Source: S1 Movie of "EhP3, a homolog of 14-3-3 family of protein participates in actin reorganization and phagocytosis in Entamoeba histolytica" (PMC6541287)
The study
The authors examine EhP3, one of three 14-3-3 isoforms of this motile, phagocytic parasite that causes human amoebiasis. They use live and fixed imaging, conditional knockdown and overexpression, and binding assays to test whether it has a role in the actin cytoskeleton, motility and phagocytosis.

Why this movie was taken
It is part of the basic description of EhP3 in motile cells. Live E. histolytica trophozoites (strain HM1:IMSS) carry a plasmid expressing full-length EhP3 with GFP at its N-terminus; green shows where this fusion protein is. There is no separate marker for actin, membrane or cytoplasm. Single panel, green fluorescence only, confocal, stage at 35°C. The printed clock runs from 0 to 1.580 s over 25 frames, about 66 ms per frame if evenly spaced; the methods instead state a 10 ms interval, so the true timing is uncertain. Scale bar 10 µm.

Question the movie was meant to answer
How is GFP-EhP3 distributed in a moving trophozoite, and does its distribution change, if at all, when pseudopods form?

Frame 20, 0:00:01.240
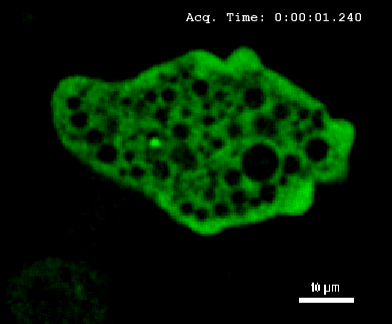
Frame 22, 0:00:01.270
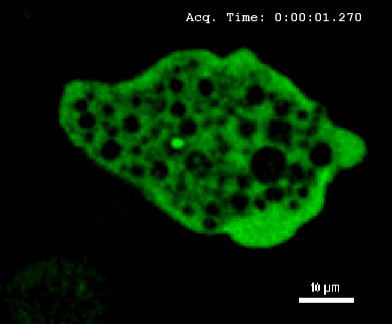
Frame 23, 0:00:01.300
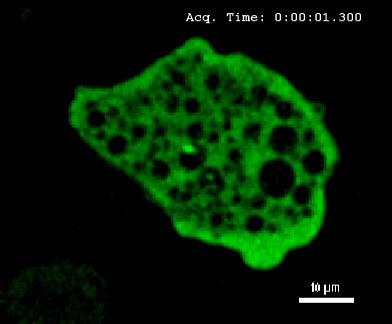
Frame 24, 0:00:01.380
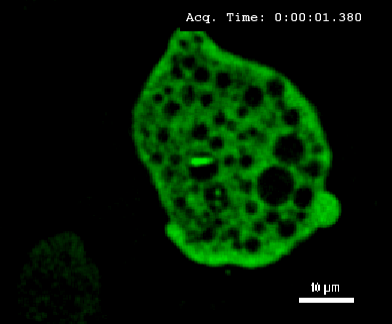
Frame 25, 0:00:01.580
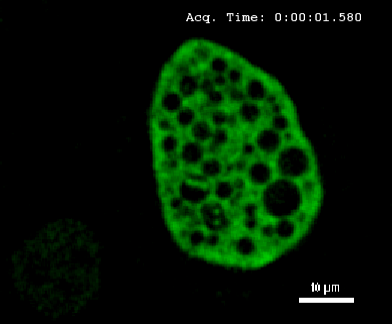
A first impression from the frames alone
A very bright compact spot becomes a straight bar lying across a vacuole, then a dim line. Seen: a spot brighter than any ectoplasm (frames 20-22) is carried with the endoplasm. It abuts a dark vacuole at frame 23, becomes a straight, blunt-ended bar about 4 µm long at frame 24, and is a dim line with dark lumen on both sides at frame 25. A thin sheet of ordinary cytosol between two docked vacuoles could explain the dim line, but not a bar brighter than cytosol. Inference: it could be a rigid rod turning from end-on to side-on, a GFP-EhP3 assembly on a vacuole septum or docking interface, an ordered ribonucleoprotein body (chromatoid bars are known from Entamoeba cysts), or ingested autofluorescent material. The background does not explain a rod in this cell. It is the only place where signal clearly exceeds clear cytosol.

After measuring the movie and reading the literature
Bright bar on a vacuole, identity unknown
In one crawling amoeba carrying a green-tagged 14-3-3 protein, a small very bright spot drifts with the cell interior, then a short bright bar is seen at the edge of a vacuole, and in the last frame only a line as dim as ordinary cytoplasm; one green channel cannot tell a protein assembly from an aggregate or swallowed debris.

The tests that would name this object, an untransfected or GFP-alone live control, a z-stack and an actin or membrane marker, cannot be run on these files. What follows is one event in one cell.

The green signal mostly behaves as the authors say: it fills the cytoplasm, leaves vacuoles dark and is brightest in clear pseudopods and cortex. The reported object departs from that. In frames 20-23 a compact spot at the top of the display range is carried with the endoplasm. In frame 24 a straight bar 3.7 by 1.3 µm lies on the upper side of a vacuole, and in frame 25 a thin line at ordinary cytosolic brightness. Clear ectoplasm reaches 189-211 and the bar is clipped at 234, so it is at least 10-20% brighter. Its normalised blob score is 1.45-1.64 in 5 frames, against at most 1.21 in the other 20. A softer bright patch in frames 16-18 briefly exceeded the cortex, so the object is not the only such place.

Bar and line sit at the same place relative to a neighbouring speckled body. The spot shifted about 2 µm relative to it between frames 22 and 23, so spot-to-bar identity is probable rather than shown. The dimming is local: cell brightness and nearby sharpness did not fall.

A cytosolic sheet between two vacuoles explains the last frame but not the bright bar. I favour, at about 55%, an inclusion, either swallowed debris or a precipitate of the overexpressed fusion, turning side-on and then leaving the plane. The local dimming with neighbours in focus counts against this. The main rival, about 28%, is an actin-linked EhP3 assembly that dissolved: EhP3 marks phagosomes and co-purifies with Arp2/3 and coactosin, and E. histolytica macropinosomes shed actin within about a minute. Against it, known coats are rings or cups, and the one other movie, all 55 frames, has nothing similar (maximum score 0.41). Cofilin-actin rods are of similar size, but in Dictyostelium nuclei they lack 14-3-3 and coactosin. Axenic, antibiotic-treated culture makes a bacterium unlikely.

Fig 2A displays the spot twice and the line once, unmarked, and omits the bar frame; the passages read do not mention it. I found no equivalent in the literature searched. It remains a curiosity, with cause and mechanism untested.

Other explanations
1. Transient GFP-EhP3/actin-type assembly on a vacuole or between two vacuoles, about 28%. For: EhP3 marks phagosomes; Arp2/3, capping protein and coactosin co-purify with it; actin leaves E. histolytica macropinosomes within about a minute; local dimming with the neighbourhood in focus, leaving a cytosol-level line. Against: EhP3 coats shown are rings or cups; no actin marker; 0 of 1 other movies. 
2. Only ordinary cytosol between two vacuoles, about 7% for the whole sequence: its brightness is too low for frames 20-24, but it fits frame 25 alone. 
3. Cofilin-type actin rod, about 4%. Dictyostelium nuclear bundles are about 3 x 0.85 µm, but 14-3-3 and coactosin were absent from them; no test in Entamoeba. 
4. Chromatoid-type ribonucleoprotein bar, about 3%: search gave nothing comparable. 
5. Camera, compression or splice artefact, about 3%: persists five frames and moves with the endoplasm; display clipping does flatten it.

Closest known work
Nearest, opened: PMC5986921, live E. histolytica actin-HaloTag: actin-rich dots, vacuoles and macropinosomes that lose actin. Same organism, similar internal, short-lived bright structures; differs in protein and in having no bar in the passages read. What is left as new is only one unidentified bright bar in a GFP-EhP3 cell. 
PMC6541287 (source, opened): EhP3 on cups and phagosomes, as rings or cups. 
PMC5225641 (opened): bar-shaped actin-cofilin rods in Dictyostelium after DMSO; similar size, but nuclear, stress-induced, 14-3-3 and coactosin absent. 
PMC4161475 (opened): EhCoactosin stabilises F-actin; no rods in passages read. 
PMC8964110 (opened): overexpressed EhVps23 gives helical arrangements by EM; other protein. 
PMC8635511 (opened by word search only, no match for 14-3-3 or coactosin): cytoplasmic cofilin rods in Dictyostelium.

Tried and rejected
Global bleaching or defocus as cause of dimming: rejected. Ordinary cytosolic fold as cause of the bar: rejected by brightness. Integrated intensity to separate rotation from growth: unusable, display clips. Linking the frame 16-18 patch to the later spot: not traceable through frame 19 and the clock gap. Fixed offset from a landmark through all frames: held for 24-25 only, moved about 2 µm between 22 and 23. Autofluorescence from the dim neighbour cell: not informative, one cell. The first measuring script failed on a missing module.

